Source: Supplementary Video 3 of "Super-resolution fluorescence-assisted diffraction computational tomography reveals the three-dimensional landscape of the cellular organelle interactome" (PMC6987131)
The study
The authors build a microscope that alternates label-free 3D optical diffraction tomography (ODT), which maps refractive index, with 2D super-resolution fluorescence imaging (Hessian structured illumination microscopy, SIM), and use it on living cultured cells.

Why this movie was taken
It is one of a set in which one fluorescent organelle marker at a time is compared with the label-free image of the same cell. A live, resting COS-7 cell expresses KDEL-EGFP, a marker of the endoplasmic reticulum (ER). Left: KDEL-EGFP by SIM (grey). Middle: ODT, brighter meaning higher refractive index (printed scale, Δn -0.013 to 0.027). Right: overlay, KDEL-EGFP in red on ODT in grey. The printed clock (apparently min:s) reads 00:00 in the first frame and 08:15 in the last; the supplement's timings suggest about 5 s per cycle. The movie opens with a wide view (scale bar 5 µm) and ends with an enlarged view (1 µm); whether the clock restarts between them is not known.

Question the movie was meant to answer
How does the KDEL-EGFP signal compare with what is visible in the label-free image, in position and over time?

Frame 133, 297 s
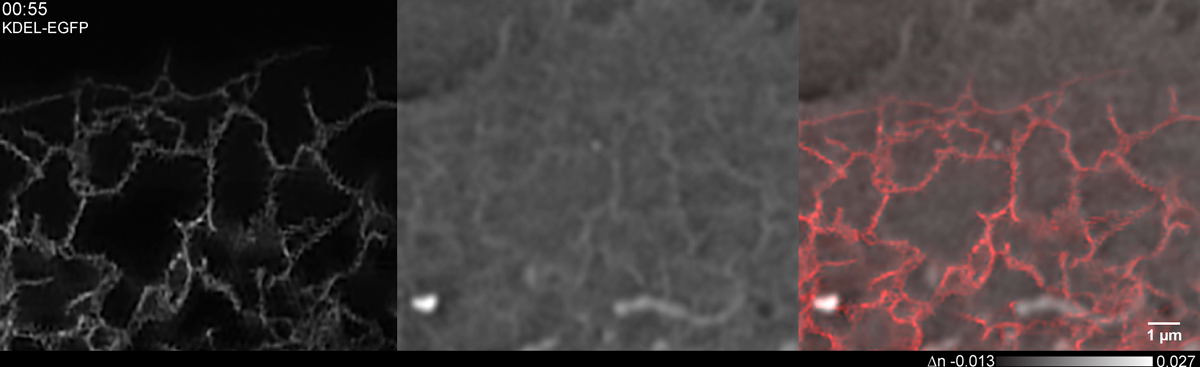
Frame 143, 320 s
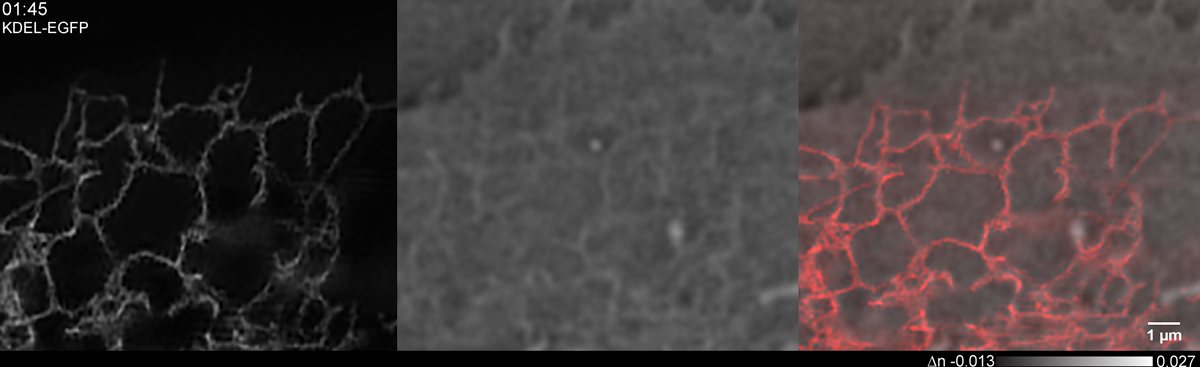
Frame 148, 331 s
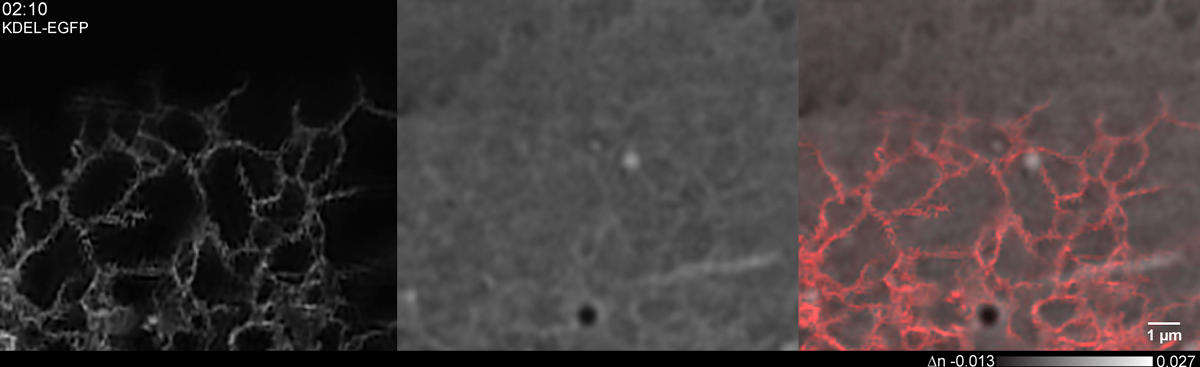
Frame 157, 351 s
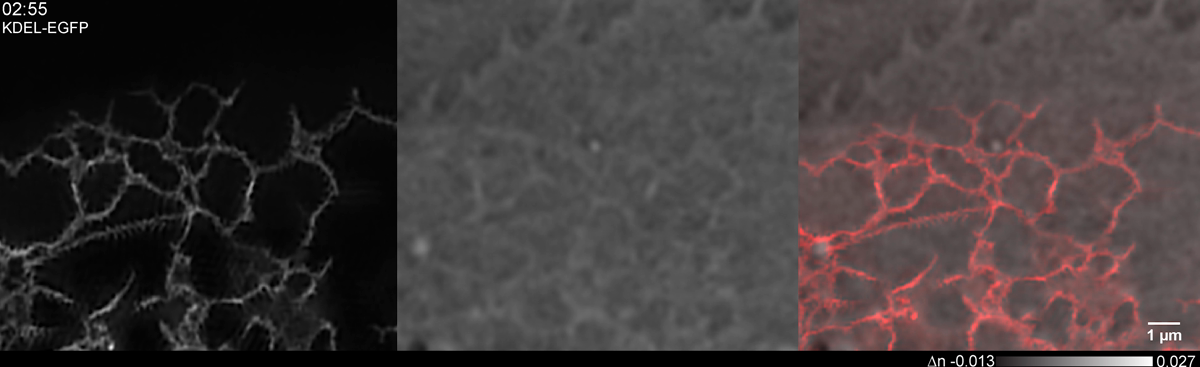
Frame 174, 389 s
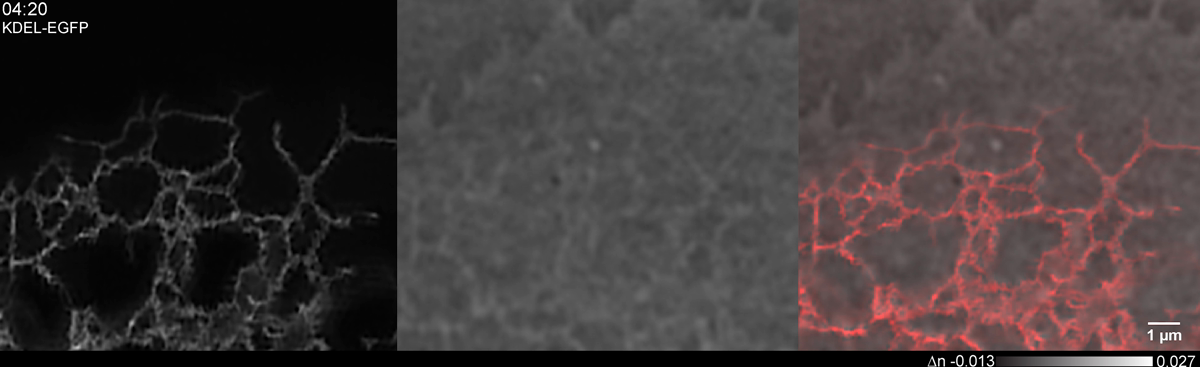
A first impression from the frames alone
A new ER tubule appears along the path of a fast organelle, ends on it, then detaches and is lost. Seen: between 02:45 and 02:50 a moderately dense body runs about 4 µm. In the same 5 s step a straight KDEL-EGFP tubule appears along that path, ending at the body. By 03:00 its end is on the wall of the opening while the body rests nearby, and by 03:10 the tubule is gone. Known: endosomes and lysosomes can tow ER tubules in other cells. Inference: label-free ODT may have caught an unlabelled cargo pulling a tubule that failed to fuse stably. The order of release, wall contact and retraction could show why some towed tubules do not become network. A shared microtubule track remains possible.

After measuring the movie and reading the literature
A moving organelle may pull an ER tubule
In one event in one living monkey kidney cell, a small moving body, possibly a late endosome or lysosome, runs across a gap while a thread of endoplasmic reticulum appears along nearly the same line and is gone from there within about 20 seconds, which looks like a known behaviour but is not proof that the body pulled it.

Endoplasmic reticulum (ER) tubules constantly extend, fuse and vanish. The first reader thought a label-free body had towed one across an opening and lost it. What would decide this, simultaneous fast imaging with lysosome and microtubule markers, cannot be done on these files, and the number of moving bodies without a strand was not counted. The claim rests on one event in one cell, plus one similar event in one of two other ER movies.

The event is real, with corrections. One round body was followed for 100 s. Between 02:45 and 02:50 it moves 4.0 µm (mean 0.78 µm/s) and is smeared in both label-free exposures. The gap is dark in KDEL-EGFP before this; at 02:50 a straight strand about 5 µm long spans it on nearly the same line. But the strand was already on the body at 02:40 and 02:45, and at 02:50 it is not: the body sits on the older wall about 0.4 µm to the side, with the strand's tip about 1 µm further on. Fluorescence is recorded after the 1.22 s label-free scan, so a leading tip is expected for a moving tow, but the lead is at or beyond the fast end.

The same body lies at the end of a thin strand 40 s earlier, and Video 12 holds a similar case. None was picked out in Video 11, by eye. The body's refractive index roughly matches LysoView-positive spots; its identity is inferred.

The coincidence tests do not carry the claim. Contact with ER is no more than random. Free ER ends are nearer the body than in distant frames, in 6 of 17 frames within 0.4 µm, but no nearer than in SIM frames one step off, and local randomisation gives p 0.02-0.6 depending on settings. Two organelles using one microtubule, without a tether, remains a serious rival.

The ending is unresolved. The strand's end is on the wall at 02:55 and shifted by 03:00; at 03:05 only a fainter, lower strand is seen, and at 03:10 traces. Sliding, retraction or leaving the focal plane all fit. The claimed order of release, contact and retraction is not shown.

The source paper uses this movie, and Fig. 3a, only to show that label-free tubules match KDEL-EGFP. The biology is known: the nearest paper I opened, in the same cell type, states that tubules grow by attaching to motile endosomes and lysosomes and measures tubules retracting unfused. Lu 2020 and Friedman 2013 were not openly readable. What is left is one illustration with an unlabelled cargo.

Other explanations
1. Shared microtubule, no tether: ER slides by its own motors or grows with a microtubule tip beside the body. For: 0.4 µm lateral gap, large tip lead; ER tips in COS-7 grow at 1.09±0.75 µm/s by several mechanisms (PMC11494354). Against: strand on body at 02:40 and 02:45, similar event in Video 12. About 32%.
2. Chance coincidence in a dense, fast-changing network. For: random points are typically 0.1-0.2 µm from ER; local randomisation p 0.02-0.6. Against: consecutive frames on one route, plus the Video 12 case. About 10%.
3. A tubule already present out of the SIM plane that came into focus. For: SIM is one plane. Against: a partial tip mid-gap at 02:45. About 3%.
4. SIM or display artefact. Serration is probably SIM motion artefact, but the line is a continuous 35-65 grey signal over an 8-10 grey gap and a strand persists for two more frames. Under 1%.
Ending: sliding/zipping into the wall, retraction after release, and loss of focus cannot be separated at 5 s.

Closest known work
Nearest paper opened: PMC11494354 (PNAS 2024, read in passages). COS-7, KDEL marker; states that new ER tubules can grow by attachment to motile endosomes and lysosomes (citing Friedman 2013 and Lu 2020), tracks newly spawned tubules that fuse or stop and retract unfused ('catastrophe', 0.25 per s), speed 1.09±0.75 µm/s; also junction sliding and ring closure. Same: cell type, marker, behaviour, speed range. Left as new: only that the cargo is seen by refractive index without a label, in one event.
PMC7744115 (Lu et al. 2020): closest by title and by that citation; not in the open collection, not read.
PMC3608491 (Friedman et al. 2013): not available, not read.
PMC7090928 (abstract opening only): ER tubules extended by motors and microtubule tips; supports rival 1.
PMC6876568 (abstract opening only): fission of elongating ER branches in COS-7; another possible ending.

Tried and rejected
Body-to-ER distance: negative, ER too dense. Free-end time-shift test: low against distant frames, but no better than ±1 frame, and confounded by density and autocorrelation; local random displacement weakened it. Fixed-line intensity scan with peak offsets: confused by neighbouring ER; only the path profiles in a check are relied on. First overlay used a 397 px offset, 4 px off; replaced by 401. Template match of zoom to wide view was weak (r about 0.45), so the body was not followed out of the crop. 'Strand ends on the body at 02:50' and 'strand first appears after 02:45' rejected. Interpretation lowered from 'partly supported' to 'cannot tell', and towing from 65% to 55%, on re-checking these counts.

